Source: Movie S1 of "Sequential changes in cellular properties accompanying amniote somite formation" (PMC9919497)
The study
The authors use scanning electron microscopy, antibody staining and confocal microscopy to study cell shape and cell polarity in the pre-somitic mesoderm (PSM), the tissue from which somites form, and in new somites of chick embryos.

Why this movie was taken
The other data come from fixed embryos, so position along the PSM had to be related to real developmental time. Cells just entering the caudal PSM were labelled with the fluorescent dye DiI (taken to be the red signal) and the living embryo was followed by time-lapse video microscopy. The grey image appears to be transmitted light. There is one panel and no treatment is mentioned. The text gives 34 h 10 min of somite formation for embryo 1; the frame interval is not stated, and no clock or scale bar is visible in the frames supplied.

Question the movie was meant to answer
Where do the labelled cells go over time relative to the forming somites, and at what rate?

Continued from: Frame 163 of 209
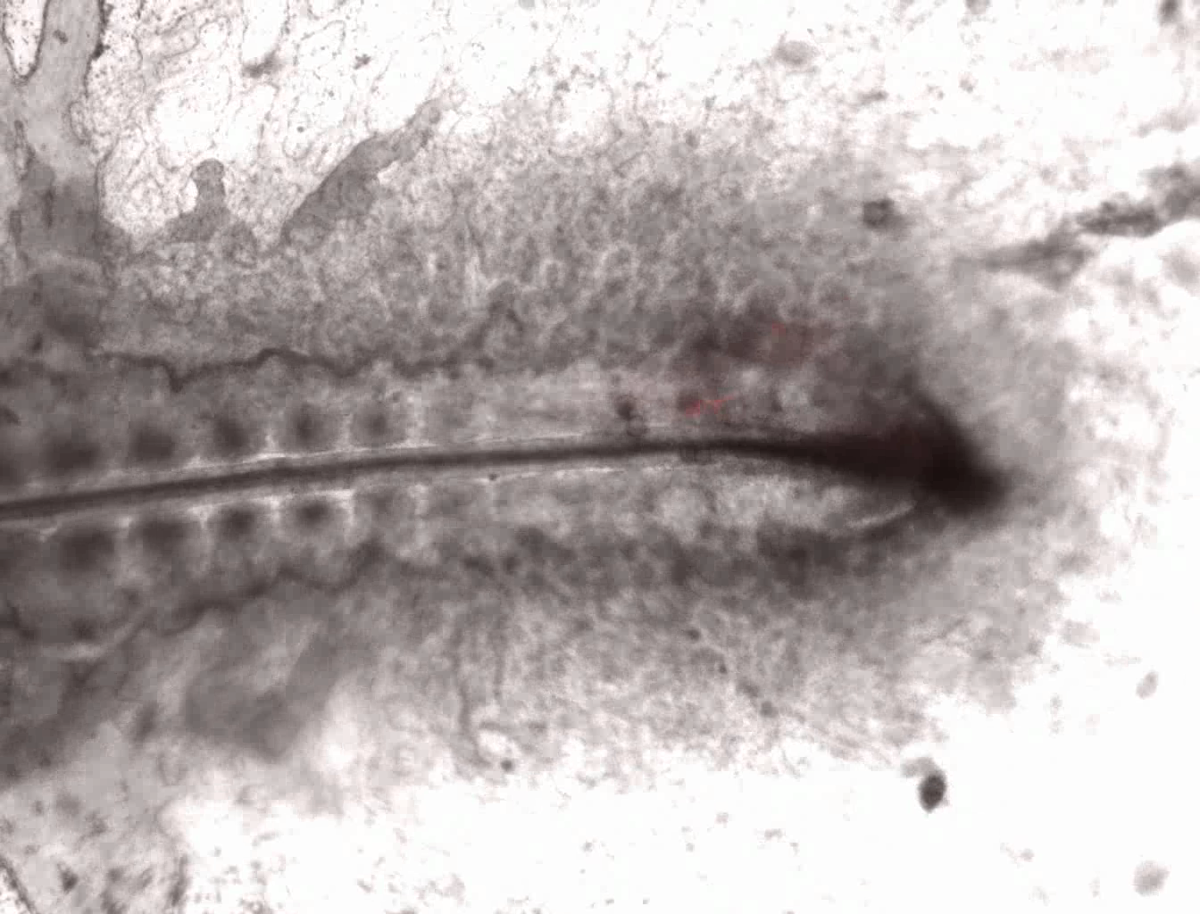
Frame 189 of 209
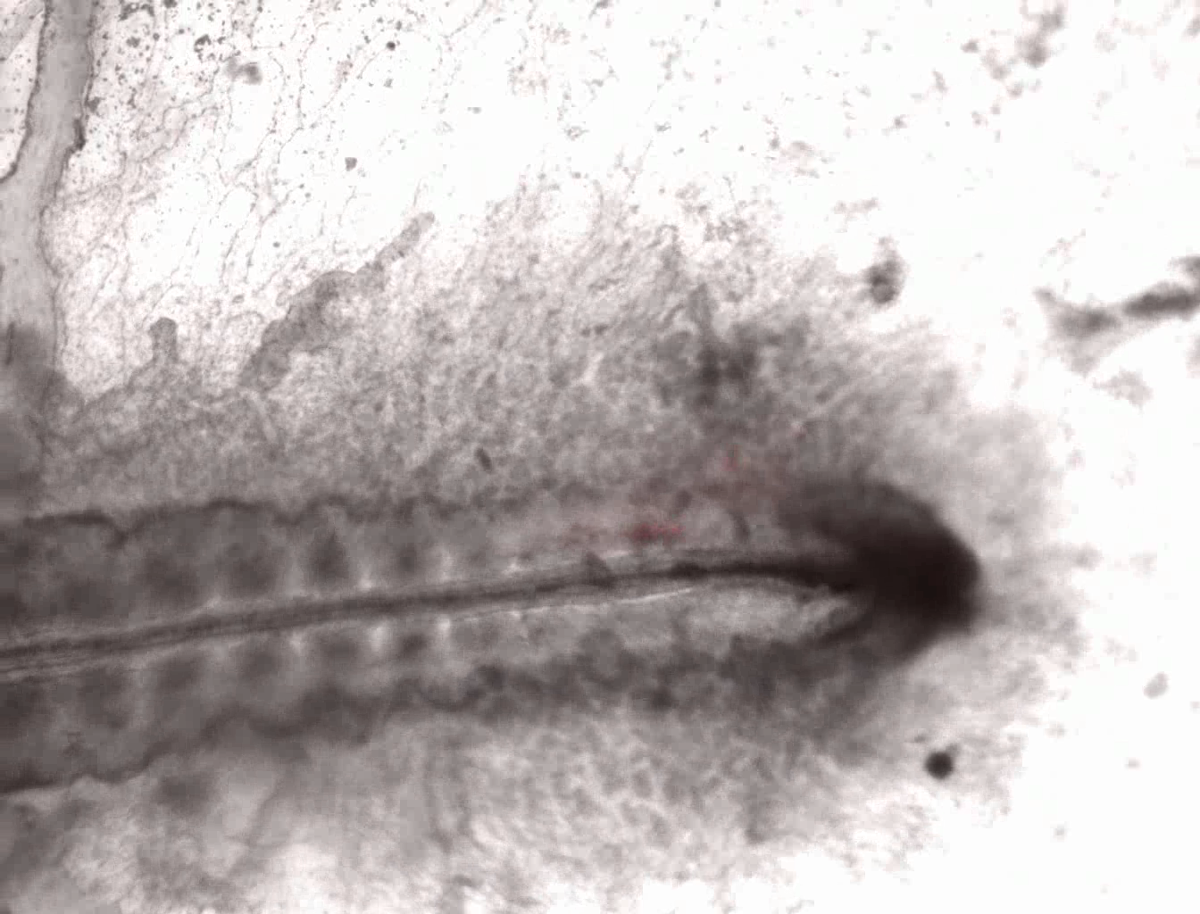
The front gained roughly one more clear somite boundary on the DiI cohort, while the tail end rounded into what looks like a tail bud. The last clear cleft of the previous frame kept its distance from the cluster, so the intervening paraxial mesoderm barely stretched; the faint cleft behind it is now distinct on both sides of the axis, and another faint one lies beyond. The cohort is about 3 block lengths from the last clear boundary, down from 4, with no sign of active forward migration. Nearly three somites were expected at the inferred timing, so segmentation has probably slowed, perhaps with long culture, unless the newest clefts remain hidden.

The dense wedge gradually became blunt, with dark arms curving rostrally around the PSM on both sides. Tissue accumulation or ventral tail folding could explain this; folding would also shorten the apparent gap to the tip, which grew only slightly. Faint label extends rostrally from the cluster, probably cells spread along the axis as the PSM elongated.

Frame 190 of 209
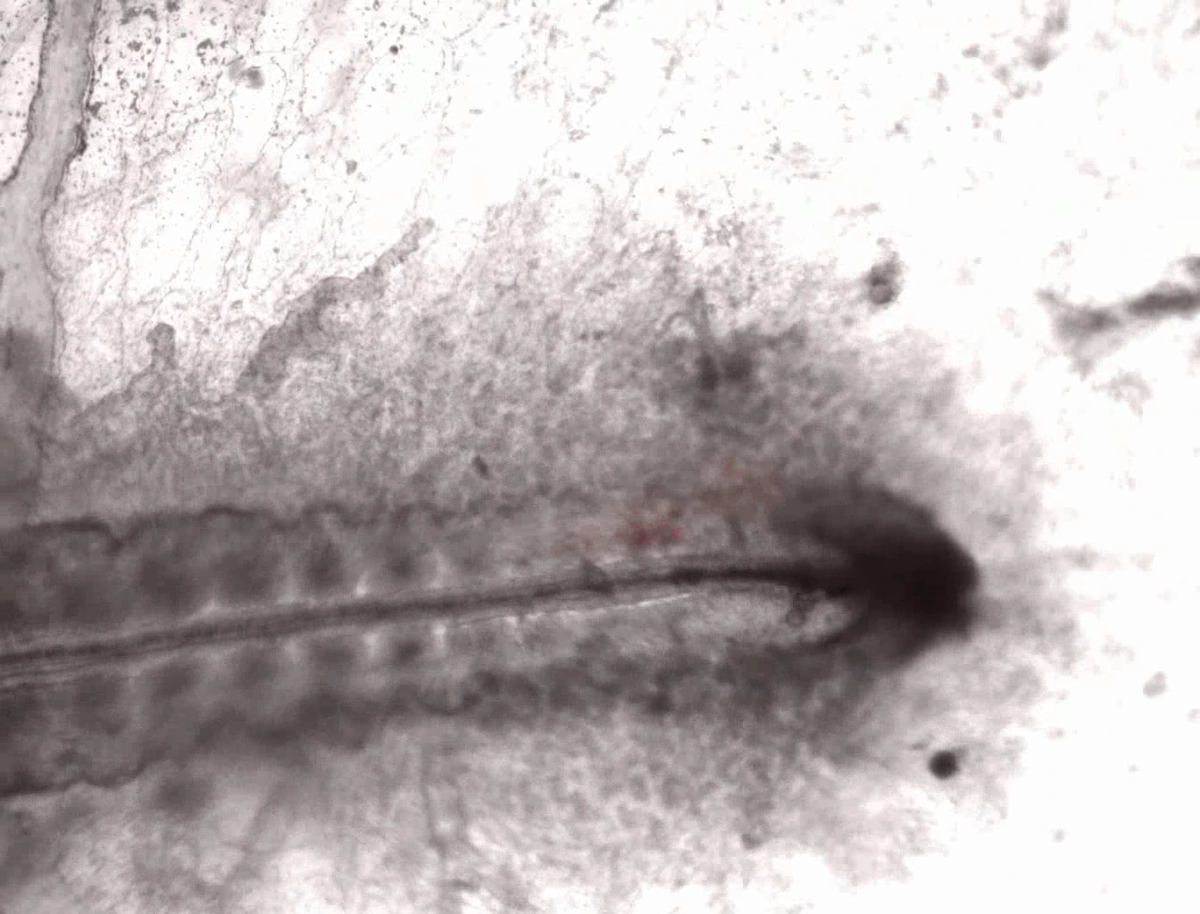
The embryo made no measurable progress over this interval. The last clear somite boundary, the DiI cluster and the tail tip kept their spacing along the axis, so the cohort still lies about 3 block lengths caudal to that boundary. The segmented trunk shifted slightly farther sideways than the tail end did. That is a small tilt or flexing of the axis and not elongation.

The faint cleft beyond the last clear boundary persists as a small bright notch beside the neural axis, on the side opposite the label. This supports a somite boundary still forming, but it has not visibly sharpened. The label rostral to the cluster also remains, so it is less likely to be a one-frame artefact, although it gives no new evidence of spreading.

In the pale tissue beside the tail bud, opposite the label, a faint line now appears as a dark, rounded knot. It could be a small tissue fold or a cell clump coming into focus; one frame cannot show that it is new.

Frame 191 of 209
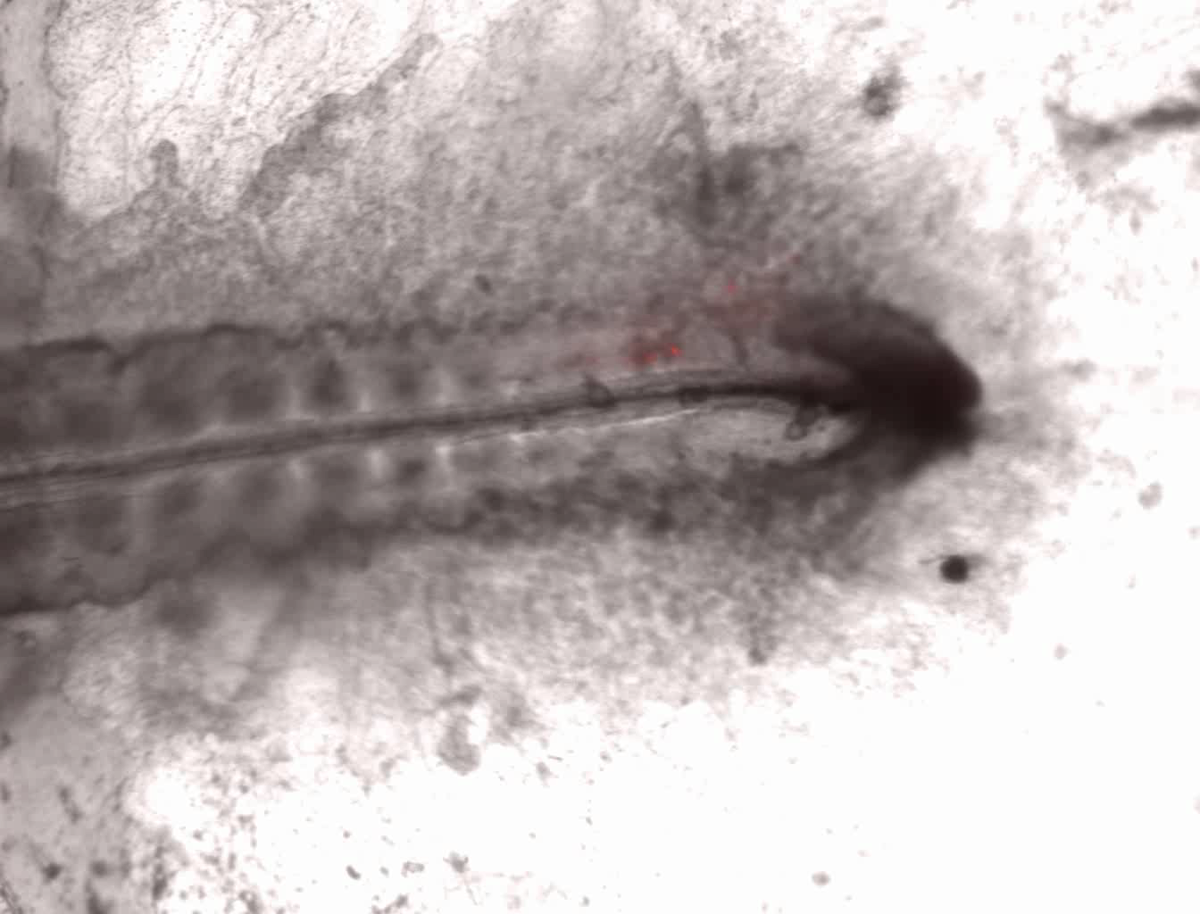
The embryo made no measurable progress over this interval. The somites, the DiI cohort and the tail bud moved sideways together as the field was repositioned, and their spacing along the axis held, so the cohort still lies about 3 block lengths caudal to the last clear boundary.

Refocusing makes the forming boundary beyond it more convincing. Its notch beside the neural axis is brighter opposite the label, and a faint counterpart now shows on the labelled side, as expected of paired segmentation. It was probably present already; once complete, it would put the front about 2 block lengths from the cohort.

The main cluster and the lateral label now both resolve into small bright spots, which weakens my view that they lie at clearly different depths. The label rostral to the cluster persists but stays diffuse. The dark knot beside the tail bud also persists, now with a rounded, hollow-looking outline. A small tissue fold or vesicle fits better than a solid cell clump, but its origin remains unclear.

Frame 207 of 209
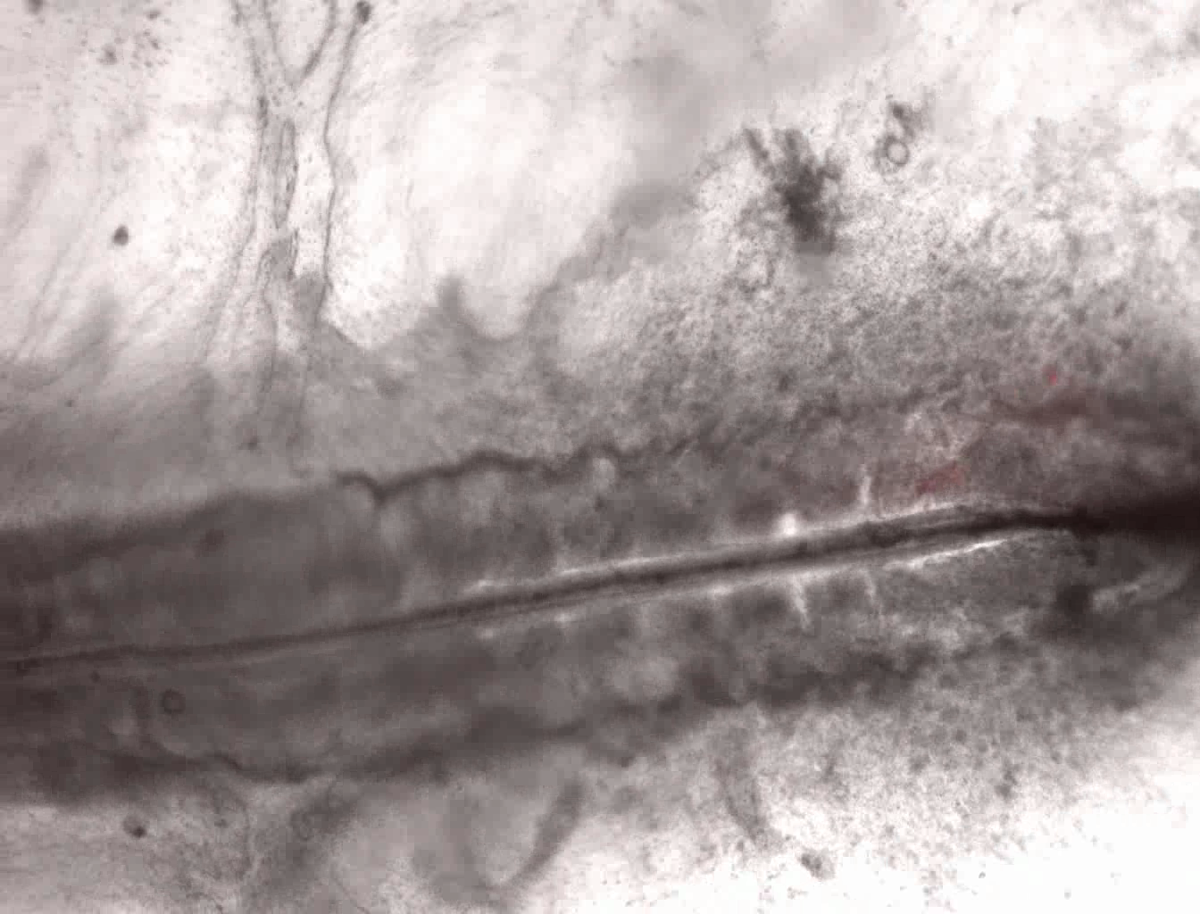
The segmentation front has reached the edge of the DiI cohort. The forming cleft I described is now a bright, complete boundary on both sides of the axis, and another pair has opened behind it. The first of these kept nearly the same distance from the cluster throughout, so the cohort's approach came from new boundaries rather than forward migration. The main cluster now lies only about one block length behind the newest cleft, down from 3, with diffuse label reaching almost to that cleft. Some labelled cells are therefore probably within the next prospective somite, though no labelled somite is enclosed yet.

At the inferred 10 min per frame, roughly two boundaries fit the 90-minute rhythm. This weakens my suggestion of sustained slowing, but the first boundary had already begun to form.

The cluster's gap to the tail tip grew by only about 5 percent before the tip left view, so elongation contributed little.

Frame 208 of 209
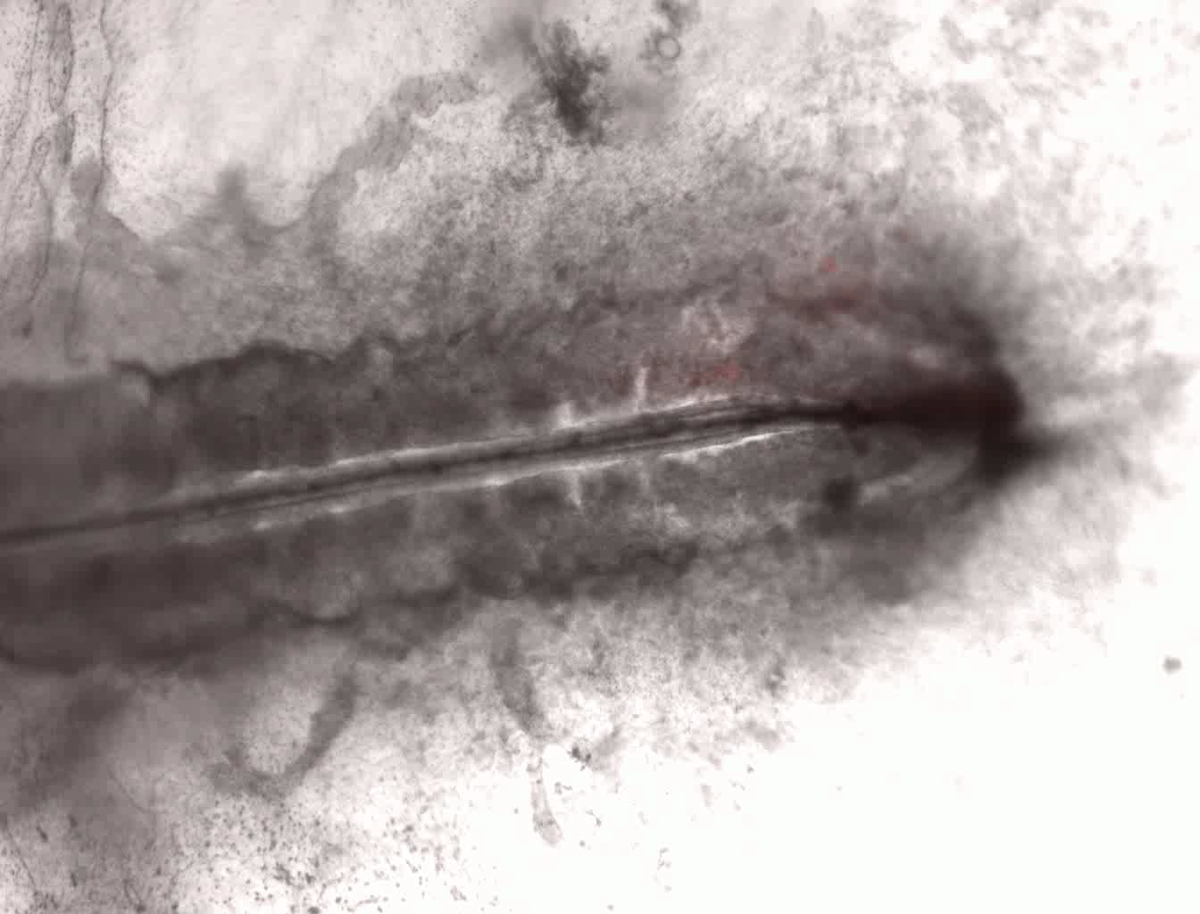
The embryo made no measurable progress over this interval. The two newest somite boundaries, the DiI cohort and the lateral tissue all shifted together as the field was moved, so the main cluster still lies about one block length caudal to the newest cleft. Both boundaries persist on each side of the neural axis, which confirms that they are real. Diffuse label still reaches the newest cleft and may extend faintly past it, too weakly to call an enclosed labelled somite.

The tail bud is back in view as a dense, rounded end, with its tip about four block lengths behind the cluster and dim label within it, so a few labelled cells probably remain there. Only about five block lengths of tissue lie between the newest cleft and the tip, roughly 60 percent of the absolute length at frame 11, when the cohort alone had 14 or 15 blocks ahead of it. Segmentation has used up PSM faster than the tail bud and elongation replaced it, which brought the front to cells that did not need to migrate forward. In chick embryos generally the PSM shrinks in this way as cell ingression slows while somites keep forming [PMC4384752].

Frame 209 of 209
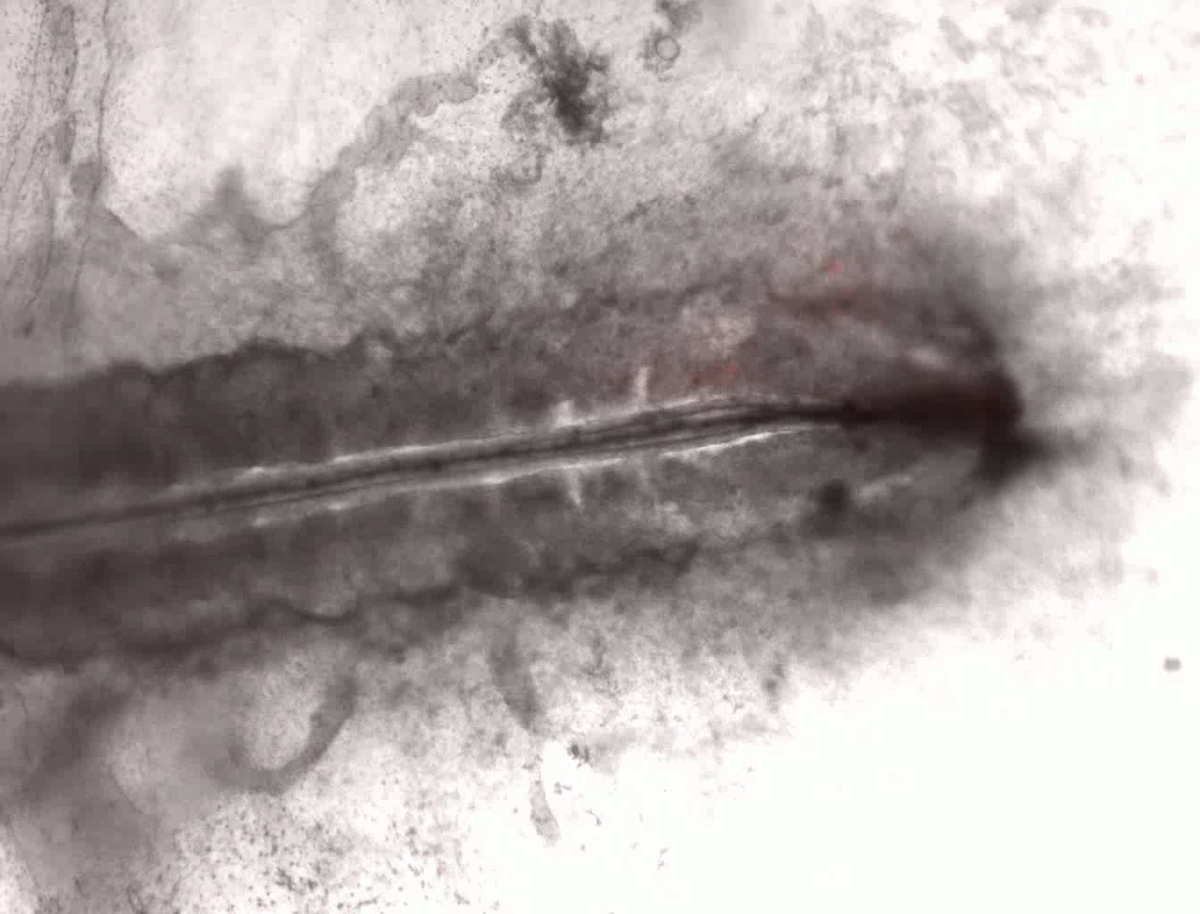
The segmentation front did not advance in this last interval, but the trunk flexed slightly. The two newest clefts, the DiI cluster and the tail bud kept their places, while the neural axis and somites rostral to them swung a little sideways and a kink in the trunk's lateral margin smoothed out. That is probably a small bend or roll of the body, perhaps from tension in the lateral sheets or early torsion, though refocusing adds to it.

The movie therefore ends with the cluster about one block length behind the newest cleft. Faint label at or just past that cleft is still too weak to show an enclosed labelled somite. Since frame 11 about 15 boundaries have become clear, or roughly one per 2.1 h at the inferred 10 min per frame, and the cohort's lead over the front fell from 14 or 15 block lengths to one. That is slower than the 90-minute rhythm, so segmentation may have slowed in culture, or the true frame interval may be nearer 7 min.

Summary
The chick embryo adds mesoderm at its tail end while a segmentation front cuts somites from the rostral PSM, so a labelled cohort can approach the front without crawling toward it. No clock is visible; times assume that 34 h 10 min spans the movie (about 10 min per frame). At first the DiI cohort sat beside the caudal midline mass, about 14 or 15 block lengths behind the last clear somite boundary (frame 11, 2 h). From about 4 h (frame 23) the tail end drew away, leaving the cohort relatively more rostral. The PSM ahead of it stretched until about 25 h, but new paired clefts outpaced that stretching: the lead fell to about 13 blocks (frame 23), 11 (frame 53, 9 h), 7 (frame 97, 16 h), 5 (frame 137, 22 h) and 3 (frame 189, 31 h). Meanwhile the tail end rounded into a probable tail bud. By the end (34 h) the newest cleft lay about one block rostral of the cluster.

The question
Partly answered. The main DiI cluster stayed in the paraxial mesoderm and passed from the caudal end of the PSM almost to the segmentation front. Tail elongation left it behind (mainly frames 23 to 79), then new boundaries closed most of the distance (frames 96 to 207). Active migration is not needed to explain this, but single cells were not tracked. About 15 boundaries became clear between frames 11 and 207, or roughly one per 2.1 h; the interval is inferred, and one boundary either way is uncertain. Frames 208 and 209 show diffuse label at the newest cleft, but no labelled somite is clearly enclosed, so full transit is not shown in this embryo.

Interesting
1. The tissue between the newest cleft and tail tip shortened from about 11 blocks (frame 97) to five (frame 209), and to about 60 percent of its absolute length at frame 11. This fits known chick biology: ingression and elongation slow while somites keep forming, so the PSM shrinks [PMC4384752]. Tail folding may add foreshortening. Sure of the shortening, fairly sure of the cause. Test: three-dimensional imaging with PSM markers and cell-entry measurements, compared with embryos in ovo.

2. About 11 boundaries appeared clearly after frame 53 (about 25 h), where a 90-minute rhythm predicts about 17. In ovo the rhythm stays near 90 minutes until late stages and slows only for the last few somites [PMC2836991]. Culture may have slowed it, or the frame interval may be nearer 7 min. Low confidence. Test: recover timestamps and image a clock-gene reporter alongside boundaries at controlled temperature.

3. The label spread into parts with different paths. The medial cluster was left in the PSM, lateral label ended farther caudal of it than it began (frames 1, 189 and 209), and a dim streak along the midline mass moved into the tail bud (frames 123, 163 and 208). The second embryo, Movie S2, also keeps label in its tail bud while other labelled cells advance through the PSM. Medial and lateral tissue may elongate differently, and some cells may be residents of the progenitor region, as known in chick [PMC10497457]. Fairly sure of the split, less of which cells they are. Test: label medial, lateral and node cells separately and track nuclei in three dimensions.

